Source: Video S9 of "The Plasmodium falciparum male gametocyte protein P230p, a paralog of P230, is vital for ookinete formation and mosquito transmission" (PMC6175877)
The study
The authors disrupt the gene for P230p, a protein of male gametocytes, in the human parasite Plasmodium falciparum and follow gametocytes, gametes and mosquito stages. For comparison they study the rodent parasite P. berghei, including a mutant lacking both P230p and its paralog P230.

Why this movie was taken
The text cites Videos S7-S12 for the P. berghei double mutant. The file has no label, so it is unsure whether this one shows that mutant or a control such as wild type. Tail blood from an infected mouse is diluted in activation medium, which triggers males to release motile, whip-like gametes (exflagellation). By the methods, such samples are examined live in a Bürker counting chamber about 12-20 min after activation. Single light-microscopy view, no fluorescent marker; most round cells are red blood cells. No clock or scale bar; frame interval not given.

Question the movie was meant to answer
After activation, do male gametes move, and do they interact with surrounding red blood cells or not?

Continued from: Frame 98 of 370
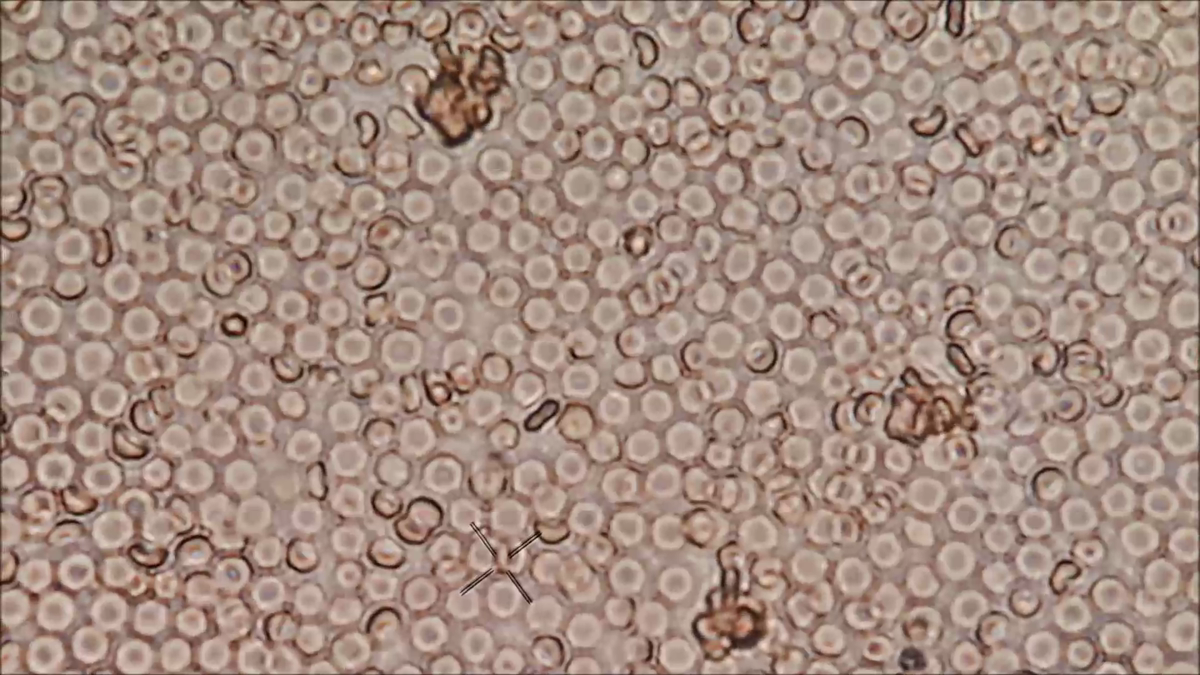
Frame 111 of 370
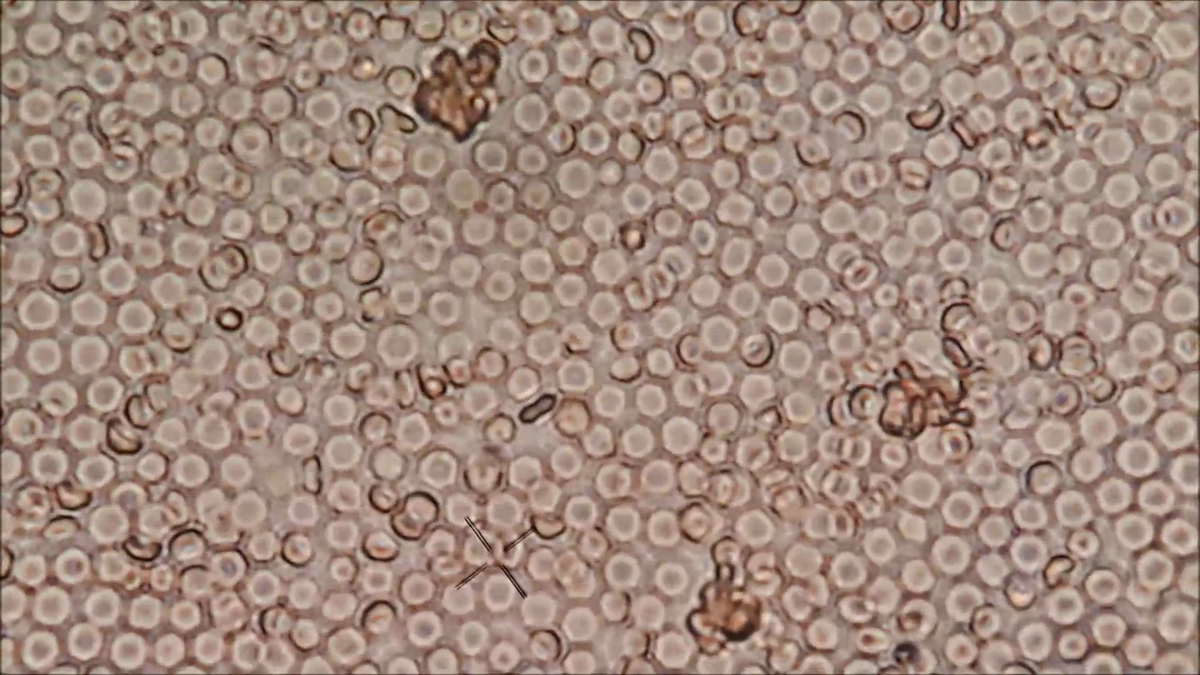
Red cells in the upper cluster are still being tugged while their shared base holds. The upright folds gather for a few frames, then by the end pull apart into thick-rimmed loops spread in a V above a tapered foot. This fits beating gametes working on anchored cells, though the gametes remain unresolved.

The main change is just outside it. The round red cell that had been pressed against this cluster's flank comes free: the overlap shrinks, and by about frame 108 a clear gap separates them. Contact with a cluster is therefore reversible, and the cell regains a round outline. At about the same time the nearer of the two curved red cells goes from pale to sharply dark-rimmed and bent, without coming closer to the cluster. It has probably tipped or folded, perhaps touched by a gamete or nudged by fluid, though passive tipping is possible. I earlier took these two cells as unaffected by beating; that now looks less certain.

The lower cluster's prongs shorten and partly merge over a folded base, while the right-hand cluster pushes a small, dark-rimmed knob out from its outer flank. The remaining free cells keep their neighbours as a faint, out-of-focus shadow crosses them, so I do not count it as gamete motion.

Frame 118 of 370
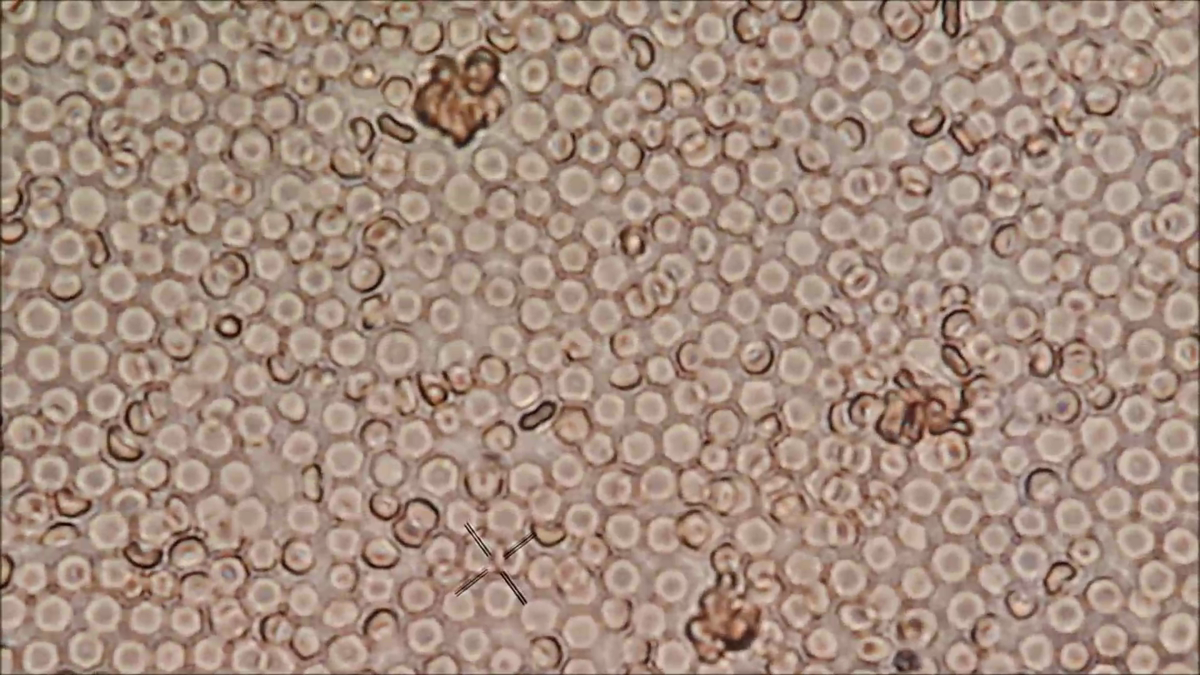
The red cells of the upper cluster are drawn partly back together, so the pull on them is still shifting while their tapered base holds. The V of loops fills in over a few frames to a broader, lobed mass, leaving one thick-rimmed loop at its outer corner. The right-hand cluster loosens from a rounded block into more separate folds, and the knob on its outer flank is held out on a lengthening, dark stalk, as a red cell stretched away from the cluster would be. The lower one changes little apart from its prongs. Uneven, unsynchronised reshaping still fits beating gametes tugging on attached cells, though neither gametes nor contacts are resolved.

The nearer curved red cell beside the upper cluster changes again: it stays bent and open for most of the interval, then within the last two frames becomes a closed, bean-shaped rod. It has probably rolled further onto its edge, nudged by fluid or an unseen gamete, or passively. The curved cell just beyond it keeps its shape, so any such force is very local. Neither it nor the round cell let go by the cluster comes closer, so this is not recruitment.

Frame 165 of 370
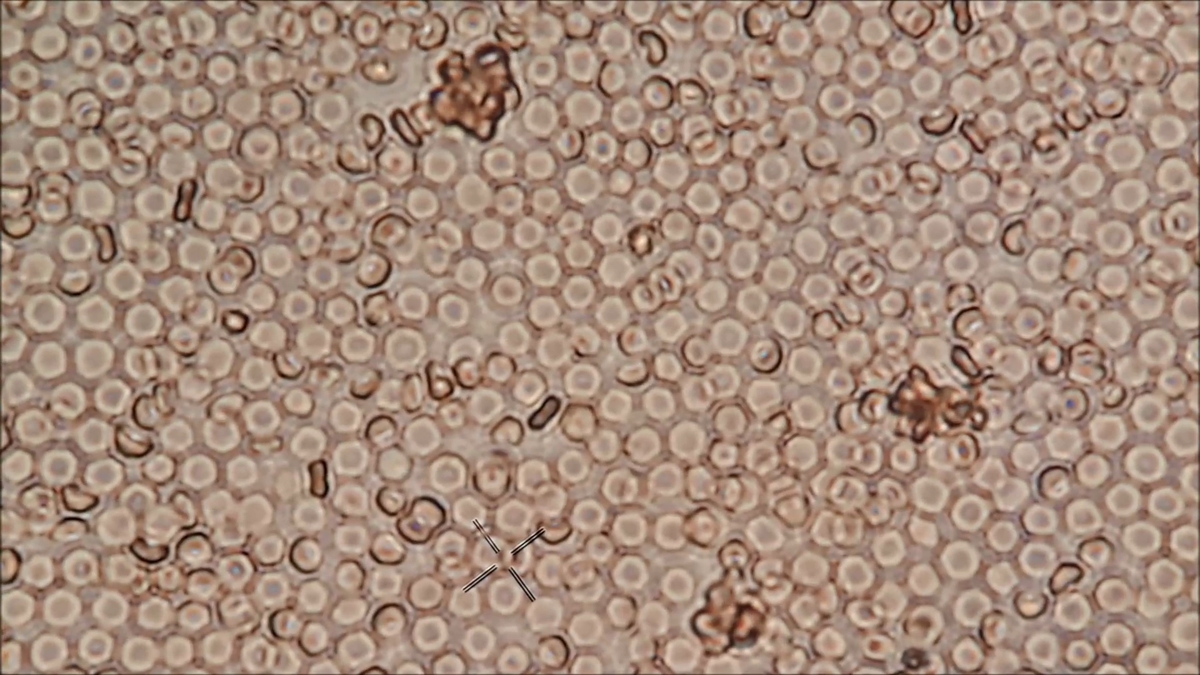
The upper cluster captures a red cell, the first clear recruitment in this movie, so its gametes probably grip as well as beat. The round red cell that had come free from its flank is first jolted and tilted across a visible gap (about frames 118-132), while its neighbours barely move; an unresolved gamete reaching out from the cluster could do this. By frame 134 the cell touches the cluster. It is bent into a hook and held so until about frame 148, then carried along the flank by nearly a cell diameter within about eight frames. It ends pale and wedged between the cluster and the bean-shaped cell, which had reopened and paled. That cell turns into a slim, dark-rimmed rod just as the captured cell reaches it, so it was probably pushed onto its edge.

The cluster ends as a taller, knobbly mass with a dark loop on top. The right-hand cluster gathers its ragged folds into a lobed rosette, while the lower one changes less.

Far from any cluster, two red cells also turn onto edge, darkening into dumbbell-shaped rods over several frames and staying so while their neighbours hold still. Tipping therefore does not require a cluster, and by itself is weak evidence of gamete action; there it may be passive, or caused by an unseen free gamete.

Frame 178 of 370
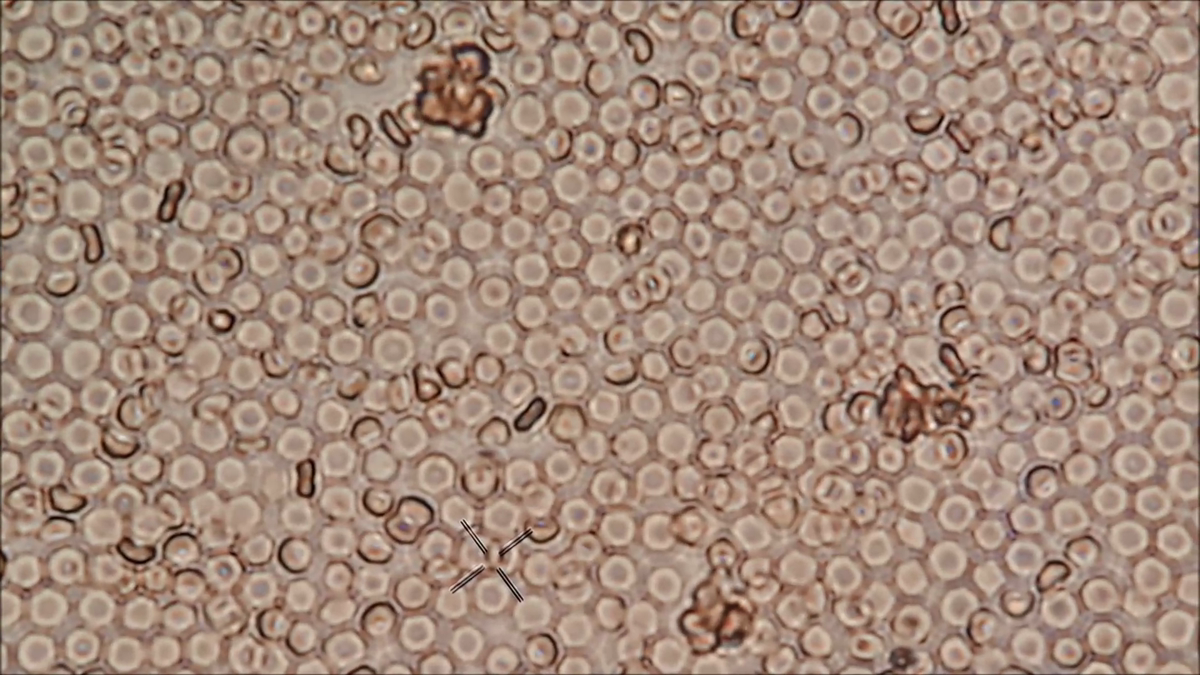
The upper cluster's red cells are still being shuffled around a site that holds them, probably by beating gametes. Its knobbly mass draws in briefly, then stacks rounded loops upward through the middle of the interval. It ends as a broader, lobed rosette with the dark loop still at its outer corner. The right-hand cluster's lobed rosette breaks into narrower, more upright folds, while the lower one keeps its pale stalk and mainly reworks its base. Each cluster still follows its own course, and none comes apart.

The captured red cell stays wedged as a pale ring between the upper cluster and the slim rod, so it is held rather than briefly bumped. The rod opens slightly but neither approaches nor leaves. Far from the clusters, the red cells that had tipped into dumbbell-shaped rods stay on edge, and the cells around them keep their neighbours and outlines apart from the shared drift. A gamete working on those rods should keep rocking them, so passive tipping now seems likelier there. No gamete is resolved, and no further cell is recruited.

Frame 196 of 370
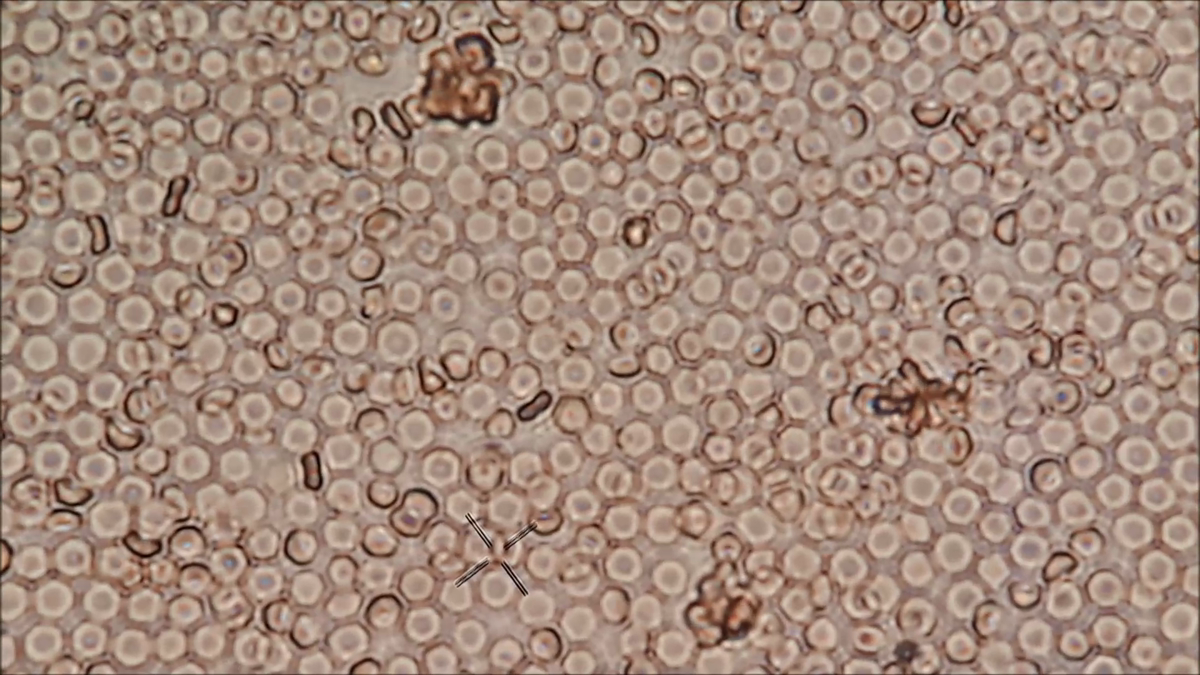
The pull on the red cells of the right-hand cluster changes direction, as expected if beating gametes tug on cells held at a common site. Two small, ring-like cells at its outer flank collapse within a few frames early in the interval. Its narrow, upright folds gather around mid-interval, then spread into a star with one dark, elongated cell lying sideways along its flank. That cell was probably stretched or turned edge-on while still attached. The rod-like red cell at the cluster's upper edge loses its dark rim by the end, as a small cell of the cluster comes to lie against its lower end; it has probably tipped, pushed by that neighbour or passively, and is not clearly drawn in.

The upper cluster keeps reworking its upper lobes over a blocky base that barely moves, with the dark loop still at its outer corner and the captured cell still at its flank. The lower cluster keeps its pale stalk while its base loosens slightly. Activity is again uneven between clusters.

Far from them, the dumbbell-shaped rods stay on edge and their neighbours share only the drift, which further supports passive tipping there. No gamete is resolved, and no red cell clearly joins or leaves.

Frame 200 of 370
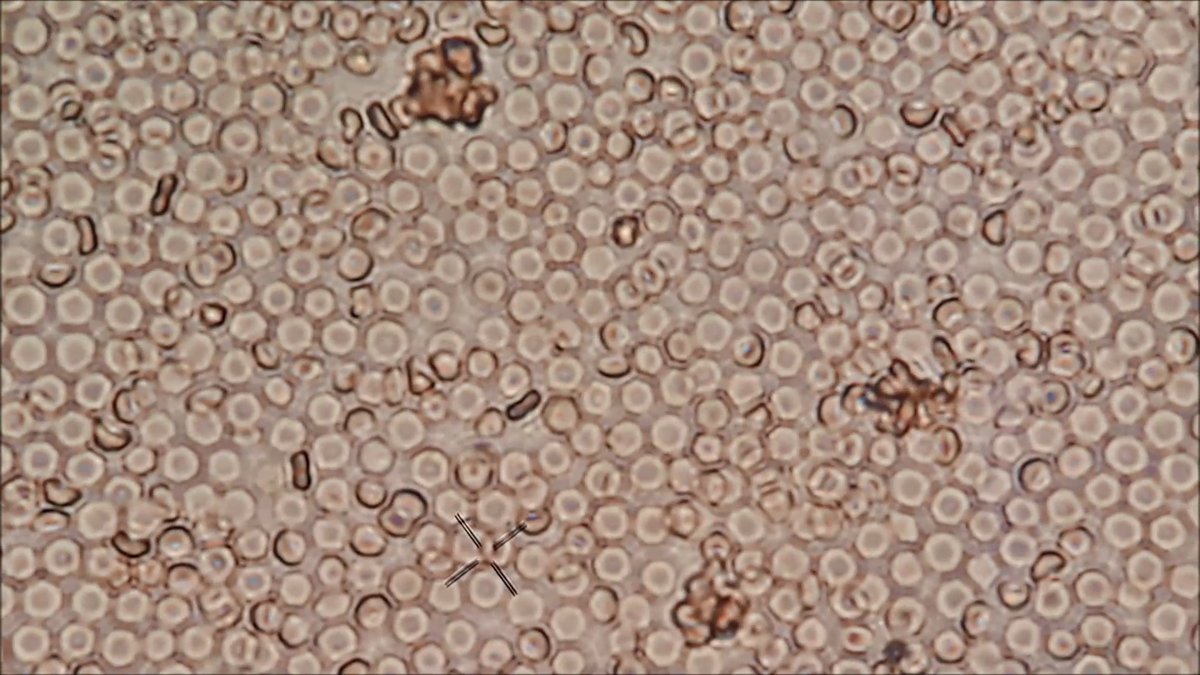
The red cells in the clusters are still being tugged while the layer around them only drifts, and this short interval brings only small changes. In the right-hand cluster the star shape persists, but the dark cell lying along its flank begins to shorten and blur into the folds. A red cell stretched by a beating gamete and then let go while still attached would recoil like this, though a change in its tilt could look similar. The upper cluster loosens slightly, with lobes showing more distinctly along its flank and its dark corner loop becoming a compact lobe. The lower one is nearly still.

The rod-like cell at the right-hand cluster's upper edge partly regains its dark outline, so its earlier fading was reversible. It is probably rocking in place, which suits intermittent nudging but does not show attachment.

Far from the clusters, the on-edge rods and their neighbours keep their shapes and arrangement. No gamete is resolved, and no red cell joins or leaves.

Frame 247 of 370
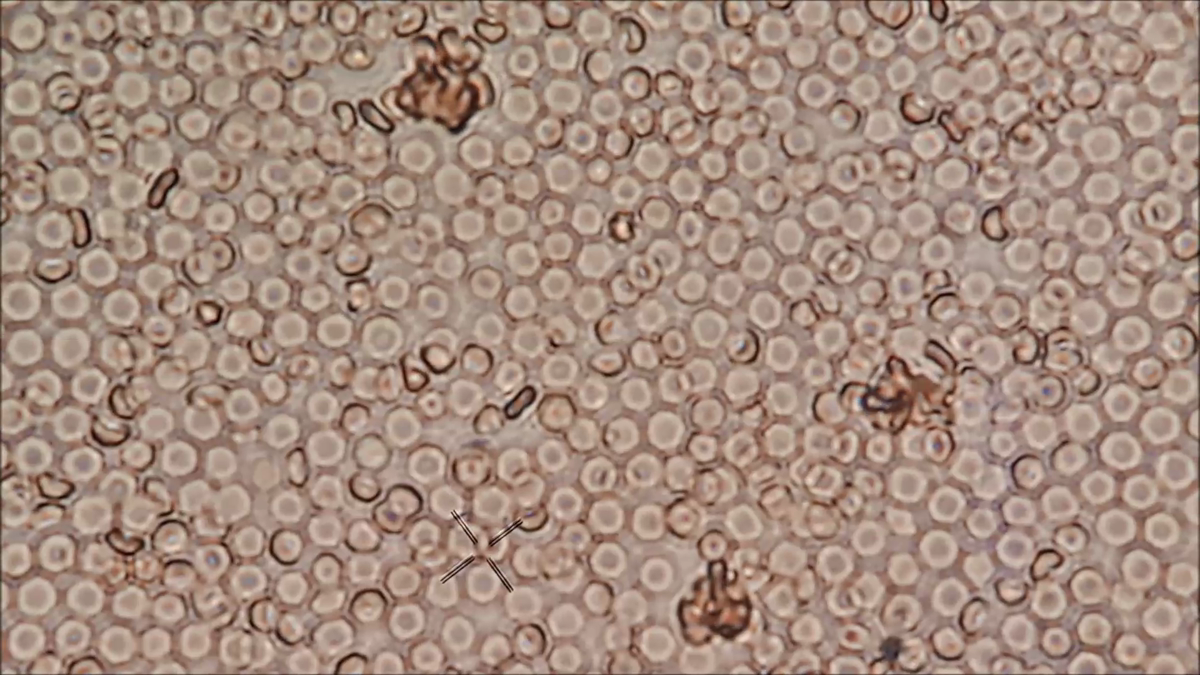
The red cells of all three clusters are still pulled about while held together, and the lower cluster, recently the quieter one, becomes more active again. Its pale stalk gives way by mid-interval to a dark, upright pair of prongs that persists, while the ragged base rounds up beneath it. Renewed tugging by beating gametes on anchored cells would do this, so the earlier lull was not a permanent stop. The upper cluster stays lobed for most of the interval, then opens at the end into upright loops over a dense base. The right-hand cluster loosens into an open fold along its flank, and the rod-like cell at its edge is dark-rimmed but still not drawn in.

Far from the clusters, one dumbbell-shaped red cell gradually pales into an oval, rolling partly back off its edge without rocking, while its neighbours keep their places. That slow, one-way turn favours passive settling over a gamete. No gamete is resolved, and no red cell clearly joins or leaves.

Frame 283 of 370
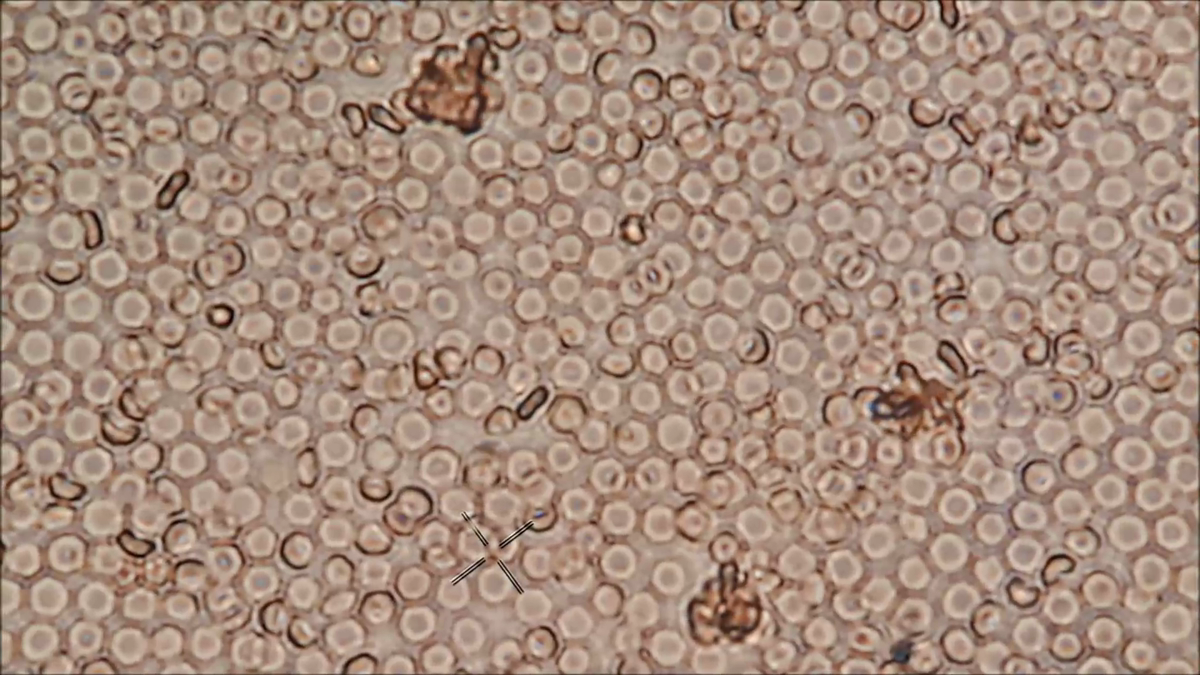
The red cells of the upper cluster are drawn together again except for one, so the pull on them is still shifting while their common site holds. The open upright loops thicken early in the interval and stand apart until about frame 268, then fold within a few frames into a lobed mass, which widens and ends blocky. A single dark, upright loop is left at its outer corner. A loop has stood at that corner repeatedly, so it is probably one red cell gripped at its base and intermittently stretched by a beating gamete.

The right-hand cluster's folds pack together around mid-interval, then loosen again, with a dark elongated cell still along its flank. The lower cluster keeps its paired prongs, now paler, over a looser base, so its renewed activity looks modest here.

The rod-like cell beside the right-hand cluster closes into a darker rod but keeps its gap, giving no sign of recruitment. Distant red cells keep their neighbours, and no free gamete is resolved.

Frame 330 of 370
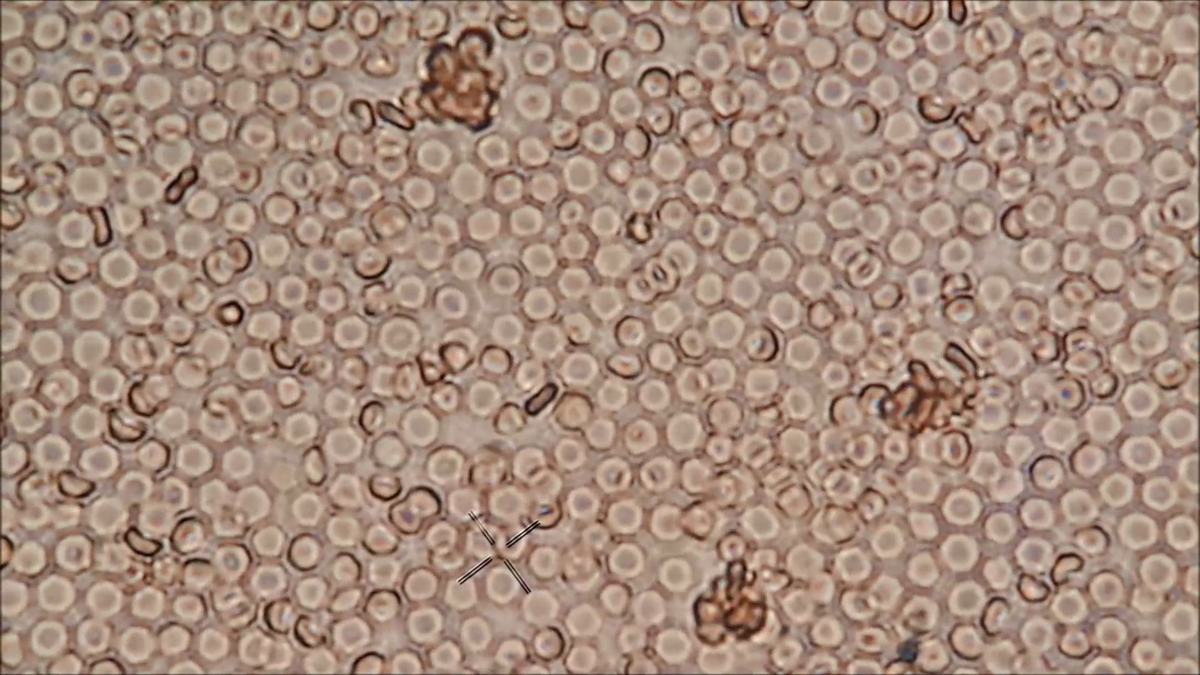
Beating gametes are probably still redistributing the pull inside the upper cluster, because the load no longer seems to fall mainly on one red cell. The dark loop at its outer corner stops standing out, and the blocky mass loosens through several arrangements into a rosette with rounded lobes along its top, over a base that stays put. Several attached cells being lifted or turned face-on together would look like this.

In the right-hand cluster, the dark elongated cell along the flank lasts for most of the interval, then is lost among narrower, upright folds at the end, so it has recoiled or tipped. The lower cluster's paired prongs draw into a darker stalk above a lobed base.

The red cell captured earlier is still held as a pale outline between the upper cluster and the slim rod, although the cluster beside it keeps changing shape, so its attachment is lasting. The rod itself comes no closer. Distant on-edge cells stay still among the same neighbours, with no rocking to suggest a free gamete. Clusters neither gain nor lose cells visibly here, and the gametes remain unresolved.

